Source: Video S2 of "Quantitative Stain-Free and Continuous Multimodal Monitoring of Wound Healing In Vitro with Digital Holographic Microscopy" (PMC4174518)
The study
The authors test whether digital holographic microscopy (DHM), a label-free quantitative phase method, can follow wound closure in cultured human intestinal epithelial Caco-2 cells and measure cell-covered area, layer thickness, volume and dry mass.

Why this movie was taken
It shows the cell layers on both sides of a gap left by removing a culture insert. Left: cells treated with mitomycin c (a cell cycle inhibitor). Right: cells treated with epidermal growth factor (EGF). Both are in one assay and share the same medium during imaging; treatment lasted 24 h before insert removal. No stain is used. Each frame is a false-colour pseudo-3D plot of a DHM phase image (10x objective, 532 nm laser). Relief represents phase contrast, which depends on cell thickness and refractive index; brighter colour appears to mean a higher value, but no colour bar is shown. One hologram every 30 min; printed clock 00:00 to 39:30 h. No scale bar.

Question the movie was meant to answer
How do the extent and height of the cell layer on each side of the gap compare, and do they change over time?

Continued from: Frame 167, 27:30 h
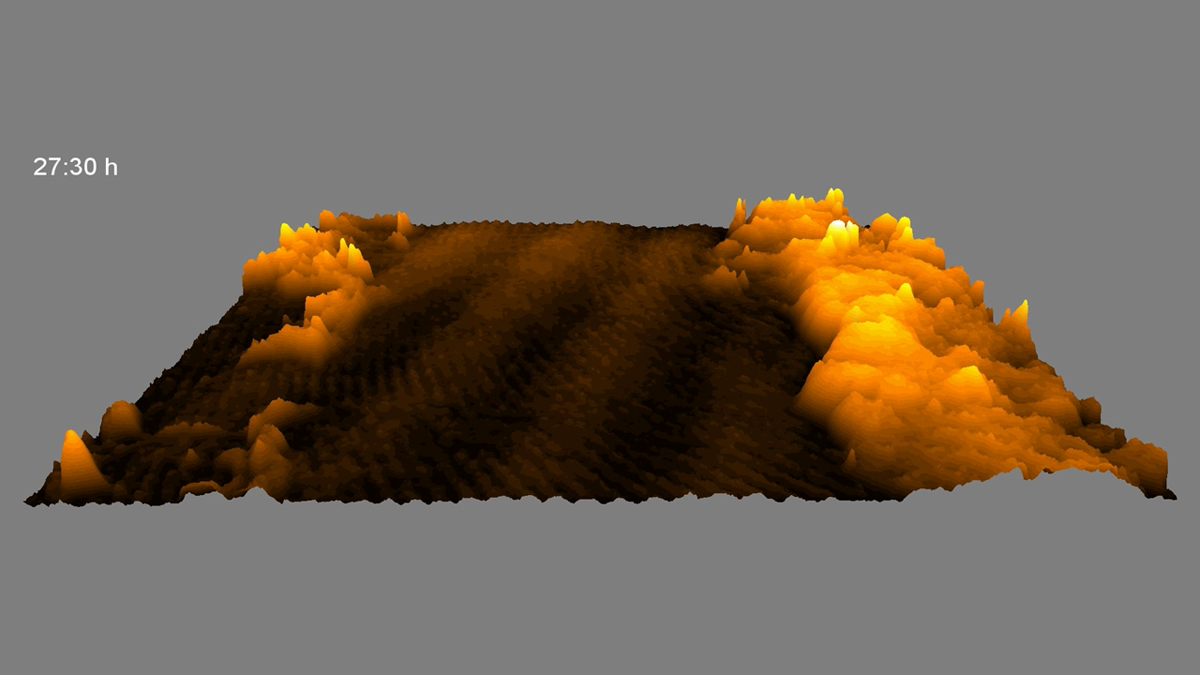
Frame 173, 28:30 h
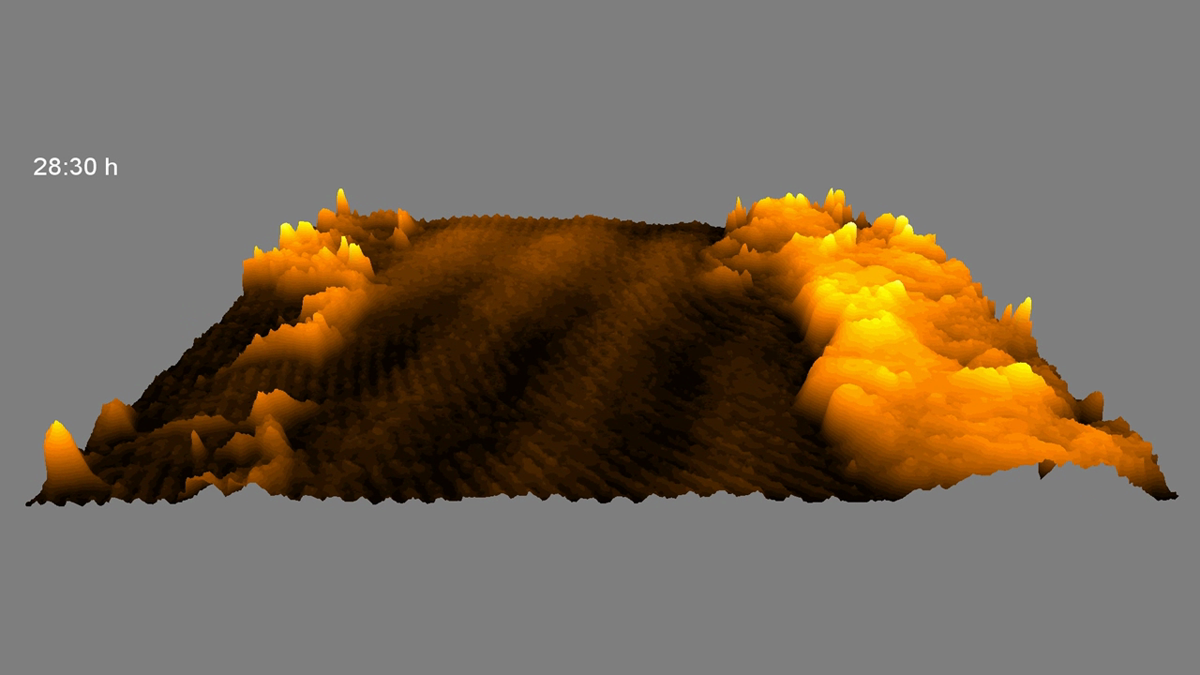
The EGF-treated sheet keeps its tall rear cells, but their apparent height is unreliable in this hour. The tall pair farther back, which had replaced one broad peak by 27:00 h, reads as a single high mass at 28:00 h and as a much lower peak at 28:30 h. Rounding, division and re-spreading of daughters could look like this, but no daughters are resolved, and the drop coincides with a brightening of the whole sheet and of the bare gap. A phase-offset or unwrapping change is therefore at least as likely as contraction and relaxation, and this is weak evidence for mitosis.

In the nearer lobe, the isolated rear peak broadens into a ridge by 28:00 h, probably as neighbouring cells crowd or rearrange. A margin mound becomes distinct too, but the lobe's later height gain may be largely a phase shift, because its front gains no clear ground.

In the mitomycin-treated sheet, the tall nearer cell or cluster resumes moving away from the gap. A narrow peak behind the edge, recognisable since about 23:00 h, stands out more sharply; a life of several hours favours a stressed or rounded cell over ordinary mitosis. The gap stays open.

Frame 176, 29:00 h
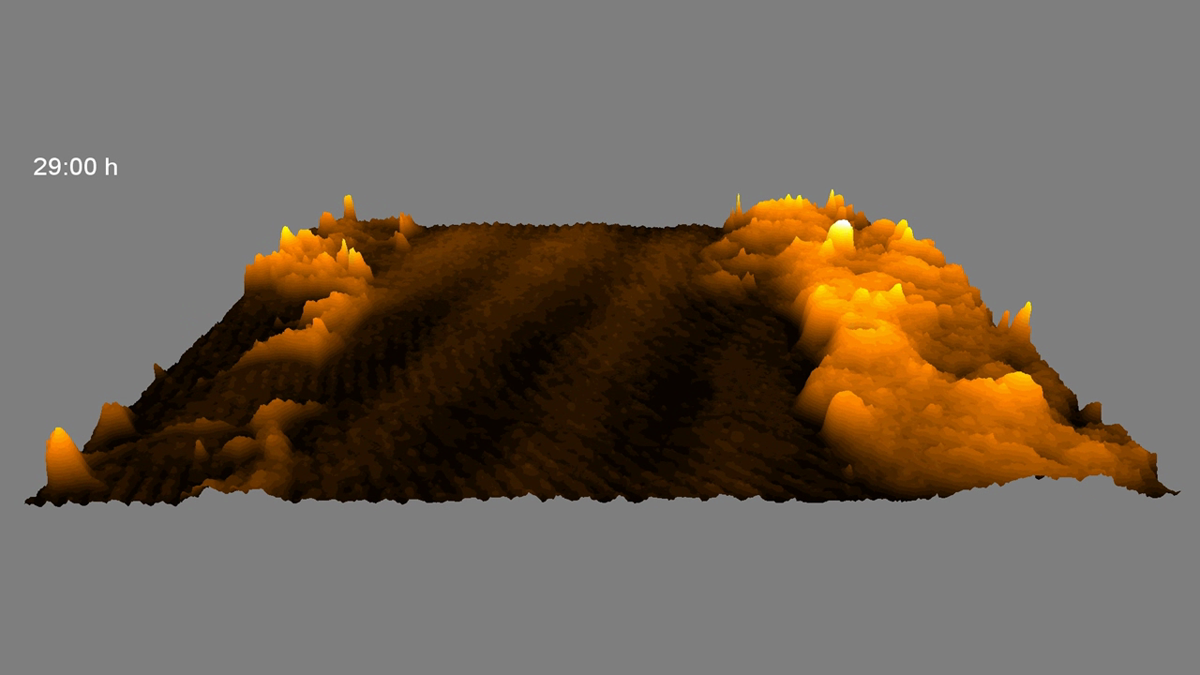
The EGF-treated sheet still holds a tall, rounded cell or tight cluster farther back: the peak that read low at 28:30 h is high and compact again. Daughters that had re-spread would not normally rebuild one compact mass within half an hour, so the cell or cluster probably stayed rounded throughout while phase unwrapping briefly underestimated it; relaxing and contracting again is less likely. Its regrowth stands against the trend, because the surrounding sheet dims. Mitosis remains possible, but no division is resolved.

The nearer lobe probably keeps most of its material: its broad dimming comes with no matching advance, the bare gap dims with it, and it looks largely like a phase shift. Its margin mound persists and stands out more clearly, consistent with crowded or contracted cells.

The mitomycin-treated sheet keeps its edge and its tall nearer cell or cluster in place, so neither side measurably closes the gap.

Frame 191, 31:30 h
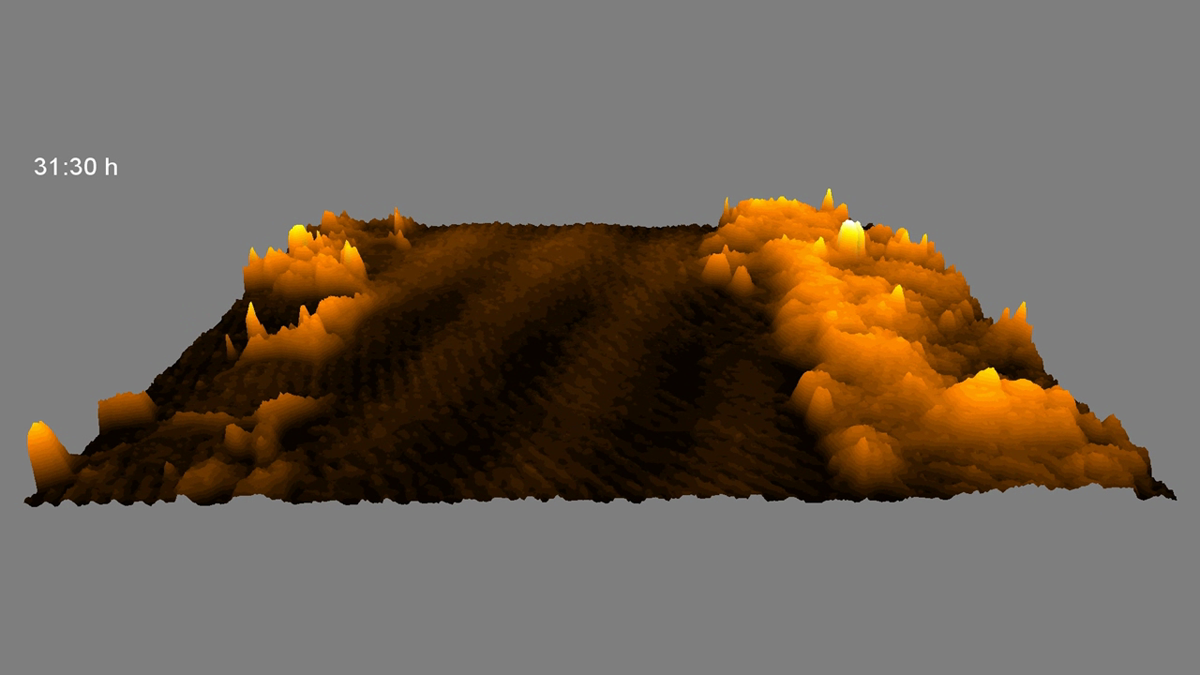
The EGF-treated sheet flattens a crowded stretch of its margin and then steps forward. The mound at the nearer lobe's edge holds until 30:00 h, narrows by 30:30 h and sinks by 31:00 h, so a contracted cell or cluster probably relaxed into its neighbours. The row of peaks farther along the ridge lowers too, leaving one. The front hardly moves until 31:00 h; by 31:30 h it stands farther into the gap, by about 1-2% of the field width along its middle and more on the far apron, where two small peaks now stand. Relaxed margin cells spreading over the substrate would explain this, but the lobe also breaks into separate domes and narrow peaks appear in the mitomycin-treated sheet in that same half hour. So abrupt a change on both sides suggests that reconstruction, or an uneven time step, contributes.

The tall cell or cluster farther back stays high throughout, too long for ordinary mitotic rounding. Its cleft appears at 30:30 h, vanishes, then returns at 31:30 h, so it shows either a shifting pair or a phase-unwrapping fault rather than a division.

In the mitomycin-treated sheet, the tall nearer cell or cluster keeps migrating away from the gap: treated cells remain motile, but this movement does not help closure.

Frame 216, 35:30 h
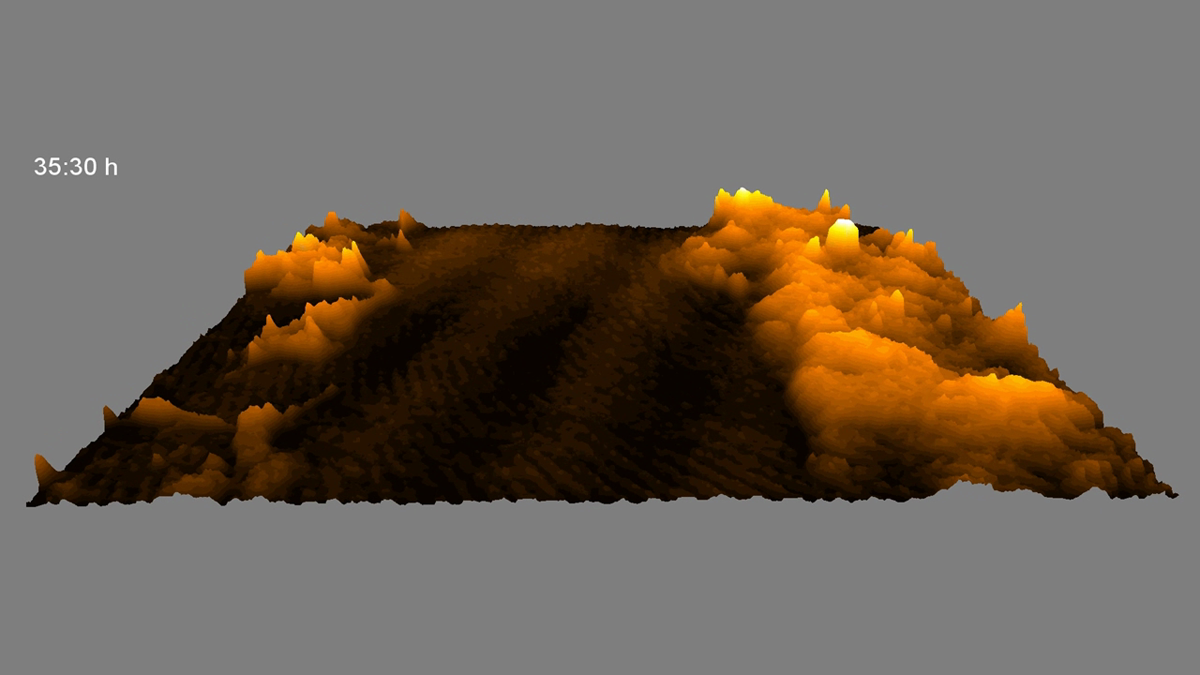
The EGF-treated sheet gains modest ground, most convincingly at its far margin. The two small peaks standing on the apron at 31:30 h sink into it by about 32:30 h, and by 35:30 h the apron is broader and reaches farther gapward, by about 4% of the field width. This fits margin cells flattening and crawling while still attached to followers, although the taller crest behind, clearest at 35:30 h, shows that the whole margin is not thinning. The middle front also edges forward. In the nearer lobe, the separate domes join into a bank within an hour and stay joined, so their separation was probably partly a reconstruction effect. The tall rear cell or cluster remains high and loses its cleft by 32:00 h, favouring a rounded cell or compact cluster over completed division.

In the mitomycin-treated sheet, edge cells reach out without following through. The nearer edge cell sends a slender process gapward from about 32:00 h, which thins by 35:30 h while the cell body drifts slightly back, and the far band pushes out a low foot after about 33:00 h. These look like protrusions that fail to pull the body forward, perhaps because adhesion or traction is weak. Its tall nearer cell or cluster shrinks at the field's border, probably by leaving view, though spreading is possible. The gap remains wide.

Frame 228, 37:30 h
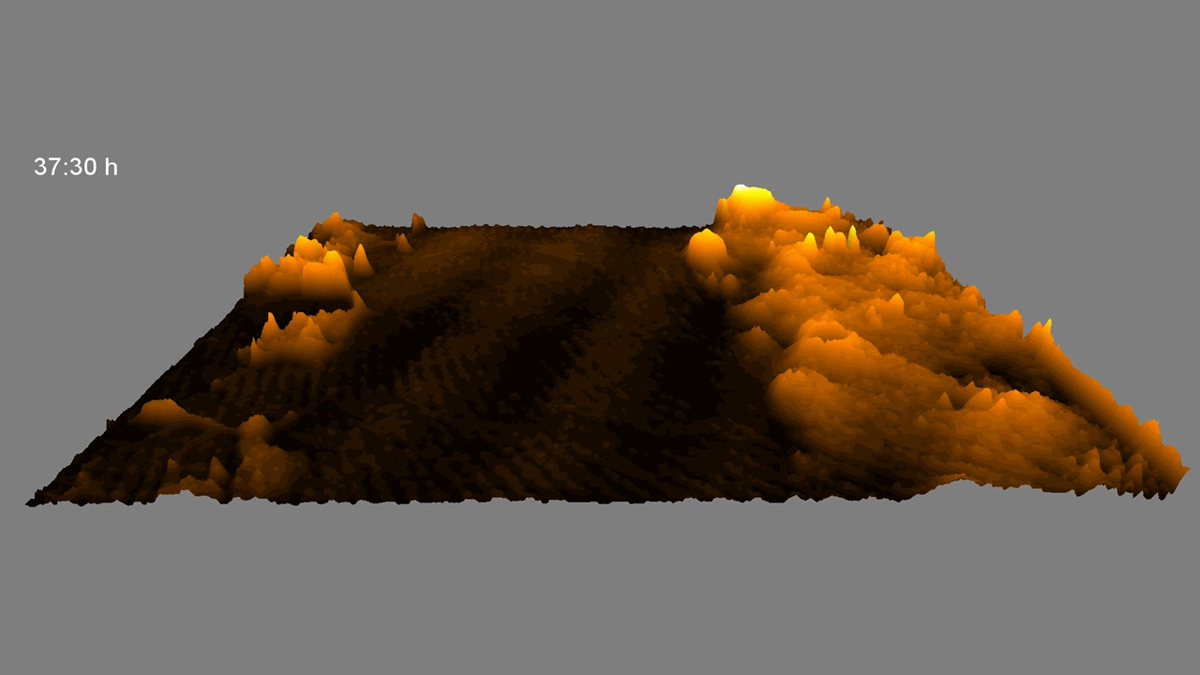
The EGF-treated sheet probably combines modest spreading with rounding at its front. A smooth dome is absent at 36:00 h but stands on the far apron by 36:30 h and persists at 37:30 h. This fits one cell rounding for mitosis, when cortical actomyosin tension and osmotic pressure drive rounding in other cells. A contracting cell or small cluster is equally possible, and no daughters are visible. The apron around the dome does not clearly advance, so its material may be drawn inward. The middle front and nearer lobe edge slightly gapward as the bank behind lowers, consistent with flattening and crawling.

The tall rear cell or cluster breaks into narrower, lower peaks, but its height flickers, so division remains unproven. The wall at the sheet's outer border, appearing abruptly at 37:30 h, is probably a phase-unwrapping fault.

The mitomycin-treated sheet shows more separate peaks and loses some low edge relief, suggesting contraction or phase change; its recent gapward creep is not sustained.

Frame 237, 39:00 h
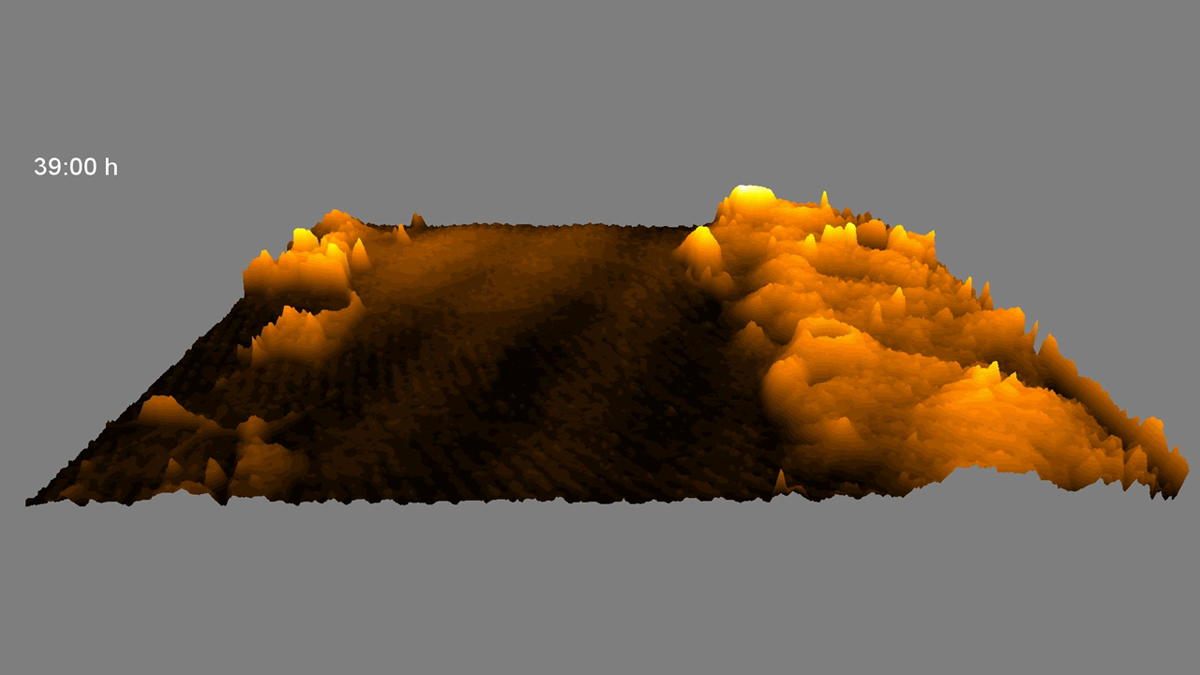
The EGF-treated sheet mostly holds its ground while thickening locally behind the front. A group of peaks on its nearer rear mass rises by 38:00 h and is still there at 39:00 h, so cells there have probably crowded or contracted; growth or division could add mass, but no daughters are resolved. The broader brightening at 39:00 h is less reliable, because bare substrate brightens too. The nearer lobe advances only slightly, as its separate front dome joins the bank, consistent with limited spreading.

The dome on the far apron stays smooth and rounded until 38:30 h, then becomes pointed with a wider, gapward-sloping base. This may be a rounded cell or cluster starting to re-spread, but at about 2.5 h without visible daughters, single-cell mitosis is now less likely. The wall at the outer border vanishes and returns, supporting an unwrapping fault.

The mitomycin-treated sheet keeps its edge and main peaks in place, so it shows no net migration, and the gap remains wide.

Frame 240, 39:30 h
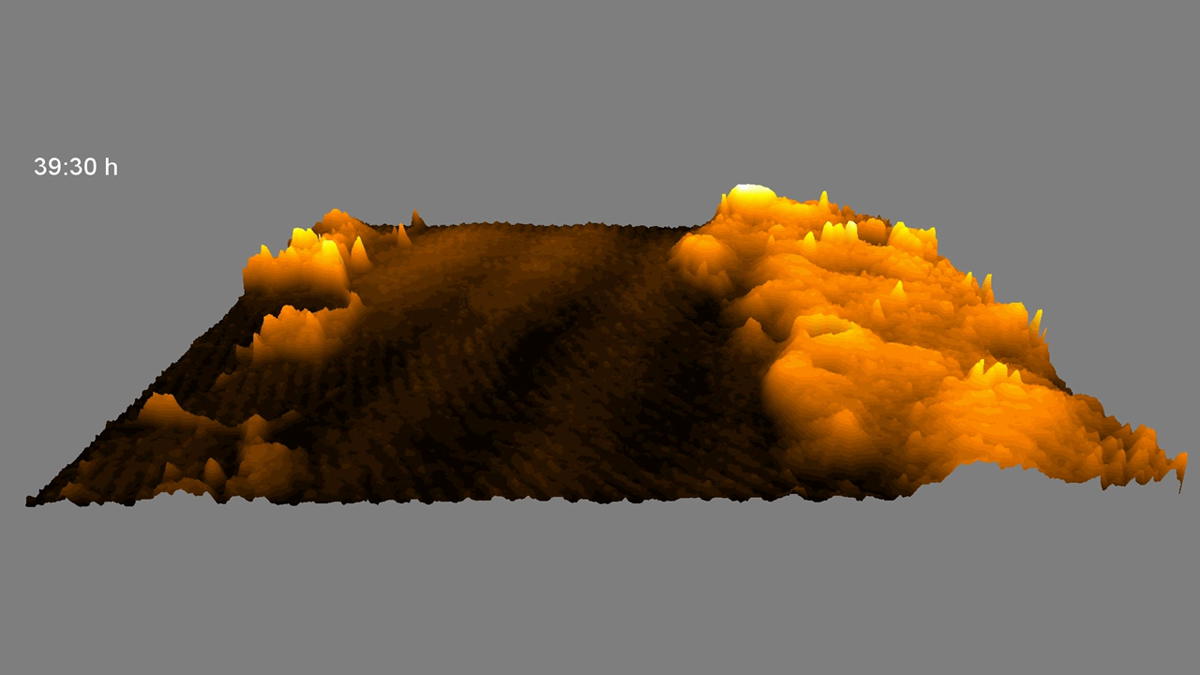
The EGF-treated sheet probably lets its rounded margin cell or cluster settle back into the far apron. The pointed dome drops to a low, slightly broader mound while the sheet around it brightens, so the loss of height is likely local. This supports the re-spreading suggested at 39:00 h, with cortical tension falling as adhesions widen, but no daughters appear and the front gains no clear ground. The sheet-wide brightening is too fast for growth and coincides with the outer wall vanishing again, so a reconstruction change probably contributes. The peaks on the nearer rear mass persist as separate points, fitting crowded or contracted cells.

The mitomycin-treated sheet keeps its edge and main peaks. Over 39.5 h, the EGF-treated front has advanced by about a sixth of the field width, so the sheet covers roughly twice its starting area and the gap has lost about a quarter of its width, while the other sheet has broken into groups with little net advance. The gap never closes, and because the sheets began unequal, the difference cannot be assigned to EGF or blocked division alone.

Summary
Removing the insert leaves two Caco-2 sheets facing bare substrate. Such cells usually close gaps by lamellipodial crawling, cadherin-coupled movement and division. At 00:00 h the EGF-treated sheet has a tall, narrow margin with a lower layer behind. The margin begins to lower and spread by 02:30-05:00 h, and its front then advances in uneven steps: the nearer lobe mainly at about 10:30-12:30 h, the middle at about 22:30-25:30 h, and the far apron most at about 31:00-35:30 h. By 39:30 h the sheet covers at least twice its starting ground, at a lower average height for most of that time.

The mitomycin-treated sheet stays motile but comes apart. From about 11:00 h one edge group withdraws, leaving a bare bay; from about 21:00 h cells behind the middle edge gather into a compact band, and by 24:30-25:30 h a bare lane separates the far and nearer groups. It ends as islands with little net advance. Several rapid height swings, especially at 27:00-27:30 h and in the last hour, are probably reconstruction changes.

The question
The movie answers this partly. Extent is clear: the EGF-treated sheet is the more continuous from the start, and its front advances by about a sixth of the field width. The gap narrows by roughly a quarter, mostly from that side, but never closes. The mitomycin-treated sheet shows little lasting gapward gain and loses cover behind its edge.

Height is less certain. The EGF-treated sheet's steep margin gives way to a broad, uneven layer whose average displayed height falls by about a quarter by 31-38 h, while the other sheet keeps isolated tall peaks and compact clumps. Without a height scale, and with phase shifts, this remains qualitative. Unequal starting sheets and one field prevent assigning the difference to treatment. The study's segmented movie, apparently of another field, shows mitomycin-treated cells scattering singly well into the gap, so poor advance is not a fixed property of that treatment. In other Caco-2 monolayers, wound closure can be sped up even with proliferation blocked [PMC6789032].

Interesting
1. The mitomycin-treated sheet separates into compact islands, in steps from about 11:00 to 25:30 h. Its cells may contract together, detach or migrate away without being replaced. I am fairly confident of the pattern, not the cause. Tracking labelled nuclei with a death dye, with and without myosin inhibition, would test this.

2. The EGF-treated sheet thins on average but not enough to pay for its spread: covered area roughly doubles while summed displayed relief rises by about half by 33-38 h. Probably material is added, by growth, division or inflow from outside the field; confidence is low to moderate, because the colour scale is uncalibrated. Calibrated dry mass in a wider field, plus EdU labelling and nuclear tracking, could separate these.

3. Tall cells or clusters persist for hours on both sides, and a dome on the EGF-treated far apron lasts about 2.5 h before sinking. They may be stressed, contracted or delaminating cells rather than ordinary mitoses; confidence is low to moderate. Live histone and membrane markers, confocal height and caspase reporters would distinguish these.

